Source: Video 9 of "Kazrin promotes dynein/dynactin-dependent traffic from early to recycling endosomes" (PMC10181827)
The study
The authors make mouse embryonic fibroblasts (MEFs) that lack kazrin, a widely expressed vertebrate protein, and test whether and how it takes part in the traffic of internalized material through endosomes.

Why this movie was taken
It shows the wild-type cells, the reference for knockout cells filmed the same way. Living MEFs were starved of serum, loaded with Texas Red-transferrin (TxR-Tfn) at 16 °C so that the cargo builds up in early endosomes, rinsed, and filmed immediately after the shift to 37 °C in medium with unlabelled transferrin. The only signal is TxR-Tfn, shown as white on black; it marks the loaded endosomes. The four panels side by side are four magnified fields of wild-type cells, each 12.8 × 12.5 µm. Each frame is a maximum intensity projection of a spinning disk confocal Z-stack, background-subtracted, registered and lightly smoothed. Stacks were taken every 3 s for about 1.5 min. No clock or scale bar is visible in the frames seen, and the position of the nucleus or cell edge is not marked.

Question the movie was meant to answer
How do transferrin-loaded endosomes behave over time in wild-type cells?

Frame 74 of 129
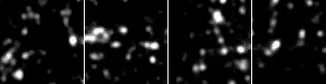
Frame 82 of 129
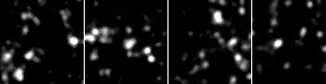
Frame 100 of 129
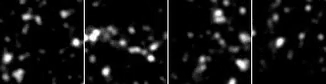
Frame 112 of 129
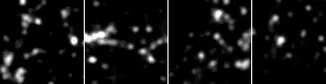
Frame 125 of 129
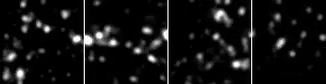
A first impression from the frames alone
A tubule beside the cluster is replaced by a compact bright endosome about 2 µm out, with only a dim remnant between. Seen: a round endosome near the cluster dims as a roughly 3 µm tubule appears along the cluster's edge (107-112). The bright inner mass of the cluster then leans onto the tubule (117-121). By frame 125 there is one round bright endosome at the cluster and a second about 2 µm away, joined only by dim signal. Known: early endosomes form sorting tubules that usually yield small carriers. Inference: a heavy share of cargo may pass along or collect at the tubule's far end, so the tubule would act as a conduit between large endosomes rather than only as a source of small carriers. A whole endosome sliding along the same track would look similar at 3 s sampling.

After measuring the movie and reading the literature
Streak beside endosome cluster becomes a bright spot
In one field of one movie, a streak beside a clump of cargo-filled endosomes gives way to a bright round endosome about 2 µm out, but the recording is too coarse to tell a sliding endosome from a tube that gathers its contents, and nothing in it shows cargo flowing between two endosomes.

The test that would settle this, whether membrane is continuous between the cluster and the new endosome, cannot be run: volumes are 3 s apart, projected, filtered and partly saturated. What follows concerns one event in one of four wild-type fields.

Transferrin-loaded early endosomes run along tracks, cluster, fuse and send out tubules. Here the appearance described is real. The file holds 30 volumes, each repeated. An outer endosome dims from frame 100 and is gone by 112, while a streak of about 2.5-3 µm lies along the cluster's lower edge. The lower lobe brightens until 121; at 125, the last volume, it has lost about 6.4k units and a round body 1.9 µm from the lobe's maximum has gained about 5.6k. The bookkeeping is only partly clean: a narrow strip holds within about ±7%, but a larger one falls 13% in the last step and the whole cluster region loses more than the new body gains.

A conduit should fill its far end gradually. The far site was brightest as part of the streak at 112, then dropped, then jumped to about three times its previous signal. That speaks against slow filling; faster flow remains possible. I give the conduit about 6%.

Two ordinary readings are harder to separate. Whole endosomes moving along the lane get about 60%. Earlier in this field a compact body of nearly the same brightness as the new one (7.3-7.9k against 8.0k) ran into the cluster with single steps of 1.6 and 1.9 µm, and another left it, stretched and rounded up. That is one inward and one outward precedent. Against it, the streak lasts three volumes, and the new body is 31% brighter than the endosome that vanished, so it is not simply that endosome returning. Rebuilding the earlier volumes by moving the new body back works, but spreading its signal along a line works slightly better in all three volumes tried. A tubule that retracts or gathers into a body therefore gets about 27%. The streak's width equals that of blurred spots, so no tube is shown.

A strict search found hits in two of five other movies (8 and 14), none a confirmed repeat: of six Video 8 hits, one looks like a moving body and five are faint or crowded; the Video 14 hit was not inspected.

The paper reports long and confined endosome movements, not this event. Transferrin tubules that pinch off, bidirectional runs and kiss-and-run cargo exchange are published. The observation stands; its mechanism is untested and needs nothing new.

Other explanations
1. A real tubule that retracts, beads or gathers into B: about 27%. For: streak over three volumes; dim remnant; B near its outer end; line model fits f121, f117 and f112 slightly better. Against: streak width is blur-limited, so a membrane tube is not shown; the lobe, not only the streak, supplies the signal.
2. Conduit passing cargo between two large endosomes: about 6%. Predicts gradual growth of the distal body. B site is brightest as part of the streak at f112 (4.9k), falls to 2.8 and 2.7k, then jumps to 8.0k, so no gradual filling; E vanished rather than filled. Flow faster than 3 s is not excluded.
3. Overlap of bodies at different depths in the projection: about 7%. The crop cuts the cluster and no single slices are available; unexplained loss in the larger regions fits it.
4. E moving outward to become the spot at (44,46): disfavoured; the f108 spot (46,49), flux 4,338, matches it (4,446) with a 0.6 µm step.
Artefacts: repeated frames are real but do not create the event; panel total is steady (142.2 to 142.0k in the last step).

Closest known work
Nearest: PMC3091875 (opened in part). Live transferrin tubules extend from EGF-positive endosomes and pinch off at the root, 2 s frames. Same: transferrin tubule then fission; differs: no compact body as bright as an endosome at the outer end.
PMC3167862 (opened in part): GFP-Rab5 endosomes at 28 frames/s run both ways along microtubules, occasionally reversing. Same as the movement reading; other cells and label.
PMC9359993 (opened in part): kiss-and-run of Rab5 vesicles on SNX1 sorting endosomes with cargo flow, worms and HeLa. Closest to docking and leaving; differs: no 2-3 µm conduit.
PMC9845747 (opened in part): review of motor-driven tubulation, fusion and fission.
PMC10181827 (source, opened): same movie; linear and confined motility only.
PMC7156633 (abstract only): kinesin-1 in scission of early-endosome tubules.
Left as new: only the unproven single case in which a streak gives way to an endosome-sized body.

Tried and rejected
- Paste-back as proof of sliding: rejected. A line of signal fits slightly better than a compact body in all 3 volumes tried.
- E returning unchanged as B: B is 31% brighter.
- E as source of the outer spot: rejected on flux and position.
- Finding field 2 in the wider Video 8: no match (r 0.44, against 0.89 for field 4).
- Gaussian fit of the f121 lower lobe: failed (saturation, crowding).
- Forward against time-reversed counts: relaxed, this field 6/5; Video 8 WT 34/54, kazKO 21/16; Video 14 7/6. Strict, Video 8 WT 4/4, kazKO 2/0; Video 14 1/1. No consistent forward excess. Mixed signs, small counts; says nothing about membrane continuity.
- WT-KO comparison of counts: not interpreted.

